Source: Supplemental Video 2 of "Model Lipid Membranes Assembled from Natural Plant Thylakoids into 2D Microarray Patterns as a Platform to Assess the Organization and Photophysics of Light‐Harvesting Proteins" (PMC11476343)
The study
The authors combine thylakoid membranes extracted from spinach with synthetic DOPC lipid vesicles on glass carrying a grid of polymerized lipid (Diyne-PC). The grid leaves square, initially empty corrals of about 20 × 20 µm. They use fluorescence lifetime imaging (FLIM) and atomic force microscopy. No living cells are filmed.

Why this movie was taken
It is a time-lapse FLIM recording made while the thylakoid and DOPC mixture sits on the template. The signal is chlorophyll fluorescence (excited at 485 nm, collected at 655-725 nm). Brightness is photon count; colour is fluorescence lifetime, from blue (short) through green to red (long). Tightly packed light-harvesting proteins are known to have shorter lifetimes than isolated ones. Related images in the paper each sum 20 s of photons; the frame interval of this file is not stated, and there is no printed clock or scale bar. The paper does not say exactly which figure panel this file matches.

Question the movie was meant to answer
How do the intensity, lifetime and location of chlorophyll fluorescence behave over time, inside the corrals, on the grid and around any adhered thylakoid material?

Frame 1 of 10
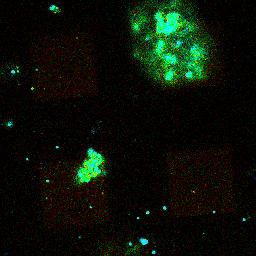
Spinach thylakoids carry light-harvesting complexes such as LHCII, in which chlorophyll b and carotenoids absorb the 485 nm light and pass the energy to chlorophyll a, which fluoresces in the collected band. In the leaf, this energy reaches photosystem reaction centres. Where the proteins pack tightly, excitations can also hop between complexes until they meet a quencher, which shortens the lifetime; in purified LHCII, adding DOPC bilayer spaces the complexes out and makes them less quenched (PMC6135645). The experiment asks whether thylakoid membrane, mixed with DOPC vesicles, spreads into a bilayer inside the corrals, and how the proteins' photophysics change as it does.

Membrane assembly is probably already under way. Three corrals glow faintly and evenly with long lifetimes while the grid between them stays mostly dark, as expected if sparse, well-separated complexes sit in a thin bilayer bounded by polymerized lipid. Most of the chlorophyll remains in undispersed thylakoid. A large piece covers much of the fourth corral, with bright shorter-lifetime clumps in dimmer material; the strip of that corral it leaves free glows almost as much as the open corrals, so bilayer has probably formed there too. At several micrometres the clumps exceed a single granum (about 0.5 µm), so they are probably stacks or aggregates. A compact piece straddles another corral's edge, and small short-lifetime particles dot the grid and corrals, probably adsorbed membrane fragments.

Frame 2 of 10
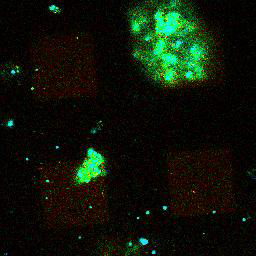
Light-harvesting proteins are probably accumulating in the corral membranes while remaining well separated. The three open corrals, and the free strip of the fourth, glow roughly a third more strongly than before, but their lifetimes stay long and the grid between them stays mostly dark. Added protein would explain this if fragments or vesicles carrying it are fusing with a bilayer that the polymerized lipid confines. Dense clustering should instead have shortened the lifetime. Small particles adsorbed on the same surface brighten much less, so a shared change in focus or photon collection is unlikely to explain the whole rise. The dimmer material in the large thylakoid piece also brightens, perhaps because the piece is settling closer to the surface.

The large piece and the compact one keep much the same outlines and their shorter-lifetime clumps, so neither has visibly spread or dispersed over this interval. Most small particles also hold their positions, which supports adsorption. One faint patch on the grid beside the compact piece has become more distinct, perhaps a membrane fragment settling toward the surface.

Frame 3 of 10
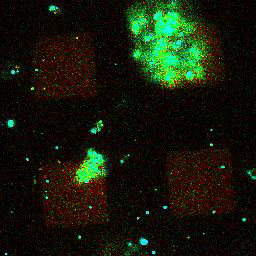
The corral membranes are still gaining chlorophyll, probably as light-harvesting protein, without clustering it: all three open corrals glow about one and a half times as strongly as in the last frame, and their lifetimes stay long. The strip of the fourth corral beside the large thylakoid piece brightens in step, still ending at the corral's straight edge. Surface particles that were already present do not brighten, which argues against a shared focus or collection change, and the mostly dark grid suggests that polymerized lipid still excludes the new membrane.

The corral touching the compact piece now fills unevenly: its glow is strongest beside the piece and falls to little more than half that in the far corner, while the two corrals without a large piece are uniform. A gradient running down from the piece is what delivery from its edge into the bilayer, followed by sideways diffusion, would produce. The piece's corral-side margin also shows more intermediate lifetimes, as either loosened packing or underlying bilayer would give.

Thylakoid fragments also seem to be arriving. Several short-lifetime particles appear on the grid and in one corral, and the patch beside the compact piece is brighter, as if settling. Their short lifetimes suggest that their proteins remain packed rather than dispersed into bilayer. The large piece's dimmer material brightens again within much the same outline.

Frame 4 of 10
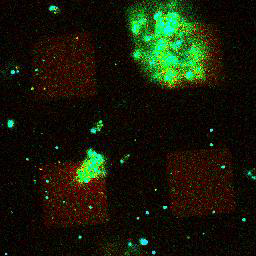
The corrals now part company. The corral touching the compact thylakoid piece gains more glow, all of it in the half nearer the piece, so the gradient from the piece to the far corner steepens; the two open corrals without a large piece stop rising. All three keep their long lifetimes, so the light-harvesting proteins there still appear well separated. The likeliest reading is that the piece's edge is continuous with the bilayer and releases complexes that are spreading outward through it. Stray light from the piece fits less well, since it should carry the piece's shorter lifetime and should also spill onto the neighbouring grid, which stays dark. The piece has not visibly shrunk, so local delivery is still inferred rather than seen.

The large piece also keeps its outline and short-lifetime clumps, and the long-lifetime strip beside it persists, which supports bilayer on the glass there. Most adsorbed particles stay in place. One on the grid and one in the compact piece's corral become more distinct, probably packed fragments settling. The grid between particles remains mostly dark, so polymerized lipid still appears to confine the membrane.

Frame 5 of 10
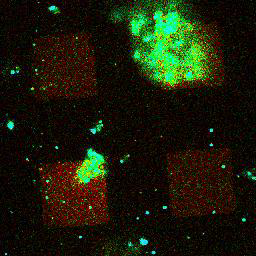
The corral touching the compact thylakoid piece pulls clearly ahead, in the largest gain so far, which strengthens the case for local delivery of light-harvesting protein. The two open corrals without a large piece change little; a focus or collection change should have lifted all three. The glow is not even: it has risen across most of the square but is still about twice as strong beside the piece as in the far corner, which has only just begun to gain. That is the pattern of a front spreading from a source and not yet equilibrated. Lipids in fluid supported bilayers could cross 20 µm within minutes, and protein complexes are usually slower, but without a clock the two cannot be told apart here. The lifetime stays long, so added protein has not obviously clustered.

The compact piece's margin inside the corral shows more intermediate lifetimes, while its part on the grid stays short. Packing may be loosening where it meets bilayer, although overlapping bilayer signal would look similar. The strip beside the large piece also brightens, as if that corral is being fed too. A hazy short-lifetime patch appears on the grid beside the large piece, probably a fragment arriving slightly above focus.

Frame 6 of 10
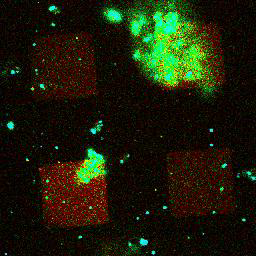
Delivery and deposition seem to be running side by side. The corral touching the compact thylakoid piece gains more long-lifetime glow, and the gain is now greatest away from the piece: the zone beside it barely brightens while the far corner rises by about a third, so the gradient begins to flatten. This fits complexes diffusing into the rest of the bilayer while the membrane next to the piece nears a steady load. The bilayer strip beside the large piece strengthens slightly. The two corrals without a large piece barely change in their diffuse glow, although packed particles newly appear in both. Adsorbing a fragment therefore does not quickly load a bilayer; contact between a large piece and the membrane probably matters more, perhaps because it gives proteins a continuous path out.

The hazy fragment beside the large piece is now bright, compact and short-lived, which supports my reading that it was settling from above focus. A new haze appears at another edge of the piece and crosses the corral boundary onto the grid. Since the grid has excluded bilayer so far, this is more likely another fragment, or a loose flap of the piece, above the surface than spreading membrane.

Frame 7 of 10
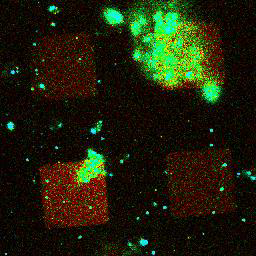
A second thylakoid body is settling beside the large piece. Last frame's haze at the corral boundary is now a bright, rounded, short-lifetime body, still soft at its edge, which favours a separate arrival over a loose flap and rules against membrane spreading over the grid. It is roughly 5 µm across, close to a spinach chloroplast, so it could be one chloroplast's thylakoid network, still stacked. It lies mostly on the grid and overlaps the corral's corner, so it might become another source of protein for the bilayer.

Bilayer appears to extend beneath the large piece. Intermediate and long lifetimes are more common in its dimmer interior, but mainly where the piece lies over the corral; the part over the grid stays short-lived, and the change between them follows the corral's edge. Filling bilayer underneath explains this more simply than a piece loosening throughout, although unpacking only where it meets bilayer is still possible. The compact piece, by contrast, shows no further shift in lifetime. Its corral gains more long-lifetime glow and the gradient from the piece continues to flatten, while the two corrals without a large piece change much less, consistent with contact-dependent delivery.

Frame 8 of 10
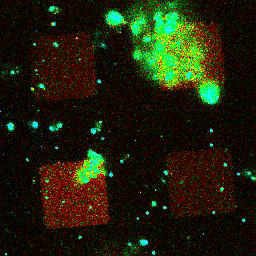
The rounded thylakoid body at the large piece's corral has probably come to rest. It is brighter and sharper-edged than last frame and reads, if anything, shorter-lived at its core. Its outline is compact, so its light-harvesting proteins stay packed: landing across a corral edge does not immediately unpack the stacks. It does have a longer-lived fringe on the corral side, where it overlaps the glowing bilayer and the edge of the large piece. The earlier arrival on the grid also stays compact and short-lived.

The bilayer beneath and beside the large piece keeps gaining long-lifetime signal, now clearer along the straight corral edge next to the new body. Because that strip was strengthening before the body landed, the older piece is the likelier source. In the compact piece's corral the gain is smaller than in each of the last few frames and falls mostly far from the piece, while the zone beside the piece no longer brightens. The bilayer thus seems to be evening out toward the load already reached at the source, without a lifetime drop, so its complexes still appear dilute. The two corrals without large pieces barely change, although new packed particles adsorb on the grid and at or inside both, which again favours contact over simple deposition.

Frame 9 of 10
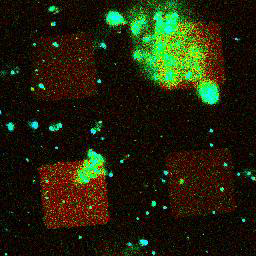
The bilayers in contact with large thylakoid pieces keep filling, now only slowly. The compact piece's corral gains a little more glow, predominantly long-lived and now nearly even apart from a somewhat dimmer far corner, and the strip beside the large piece strengthens by about a tenth. Both source pieces keep their outlines and short-lifetime clumps, so any protein they release is probably a small share of what they hold. The gain in the compact piece's corral has shrunk at each step since its largest jump in frame 5, and did so while the gradient flattened. That fits a membrane evening out toward a fixed load at the piece's edge; exhaustion of easily released complexes could add to it.

The rounded body keeps its place, size and slightly oval outline and stays short-lived and sharp-edged. It therefore looks adsorbed and still stacked, and no long-lifetime fringe spreads from it onto the grid.

Packed fragments still arrive: one appears in a corral without a large piece, another on the grid. That corral's diffuse glow barely changes, again favouring contact over simple deposition.

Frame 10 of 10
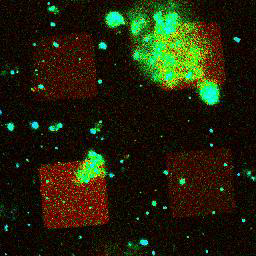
The filled bilayer is approaching a plateau, at least over these last two intervals. The compact thylakoid piece's corral gains only a few percent, mostly in its far corner, so the square is now nearly uniform and about twice as bright as the corrals without a large piece. It stays long-lived, so its light-harvesting proteins remain dilute even at the highest load seen here. A balance between the piece's edge and the bilayer would explain this well, since the zone beside the piece levelled off first and the rest caught up; exhaustion of easily released complexes is also possible. The two corrals without large pieces still lag well behind, although a particle inside one brightens and others appear on the grid.

Long-lifetime signal within the large piece remains limited by the corral's edge, while the piece's part over the grid and the compact piece's grid side stay short-lived. This fits bilayer running beneath the pieces, with local unpacking there possible but not required. The rounded body barely changes shape or lifetime. The longer-lived fringe on its corral side is no wider than before and overlaps bilayer, so it is not evidence of unpacking.

Contact-dependent delivery remains the best reading, but intensity and lifetime cannot identify the mobile species; photobleaching recovery in the bilayer could test its mobility.

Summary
Spinach thylakoid membrane, still packed with light-harvesting proteins, appears to pass material into bilayers confined by polymerized lipid. With no clock, only frame order can be given. In frames 1-3 all corrals, including the free strip of the one under the large piece, gain a weak long-lifetime glow, more than doubling, while most surface particles already present brighten little; dilute complexes entering bilayer fit better than a focus or collection change. The two corrals without large pieces then nearly stop, despite packed fragments adsorbing in them. The corral touching the compact piece keeps filling, from the piece outward: its glow falls away from the piece in frame 3, most steeply in frame 5, when the near side is about twice the far corner, and evens out by frames 9-10 as the near side levels off first. This favours delivery through contact followed by lateral diffusion. Gains shrink from frame 6 and are only a few percent by frames 9-10, leaving that corral about twice as bright as those without a piece. The pieces persist. A rounded body appears as haze at a corral edge in frame 6, is compact and at rest by frame 8 and stays short-lived.

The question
The movie answers this partly. Location is clear: long-lifetime diffuse signal stays inside the corrals and ends at their straight edges; the grid gains only a faint background apart from adsorbed, short-lifetime particles and larger bodies. Corral intensity rises everywhere early (frames 1-3), then mainly where a large piece touches bilayer (frames 4-8), and nearly levels off by frame 10. Corral lifetime stays long despite the rise, so dense clustering is not evident. Thylakoid clumps stay bright and short-lived. Intermediate lifetimes increase in the dimmer parts of the pieces that lie over corrals (compare frames 3 and 10 in the large piece), but hardly over the grid, as expected if bilayer signal adds from beneath. Rates and lifetime values cannot be given without a clock and a lifetime scale, and the brightest thylakoid is saturated in display, so a small loss from it would not show.

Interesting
1. The filling gradient is a built-in diffusion experiment: the glow spread over about 15 µm and flattened over roughly four frames after frame 5. The zone beside the piece levelled off first, suggesting a fixed load at its edge, with spreading limiting the rest. The paper's Supplemental Video 1 repeats the main pattern: the corral touched by an early piece is brightest, with a gradient in its frames 4-6 that flattens by frame 7. Confidence is good for the pattern and moderate for the cause. The frame interval would turn it into a diffusion coefficient; photobleaching recovery would check it.

2. Contact may not be sufficient. In Supplemental Video 1, bodies landing in already filled corrals do not clearly raise their glow in a lasting way, and corrals without a large piece differ about 1.5-fold among themselves. The rounded body here likewise stays packed. Pieces present while bilayer forms may join it better than late arrivals. This is uncertain; many corrals, with thylakoid added before or after bilayer formation, would test it.

3. The mobile species may not be intact complexes. Chlorophyll released into lipid could also have a long lifetime; 485 nm excitation favours chlorophyll b and carotenoid-fed complexes, but does not exclude free pigment. Excitation spectra showing energy transfer from chlorophyll b, and decay curves compared with LHCII and free chlorophyll in DOPC, would separate them.

4. Long-lifetime signal in the large piece stops at the corral's edge, even beneath the piece. Bilayer running underneath is the simplest reading, with unpacking only where bilayer is present as the alternative. Optical sectioning, multi-exponential lifetime fits and atomic force microscopy could decide.

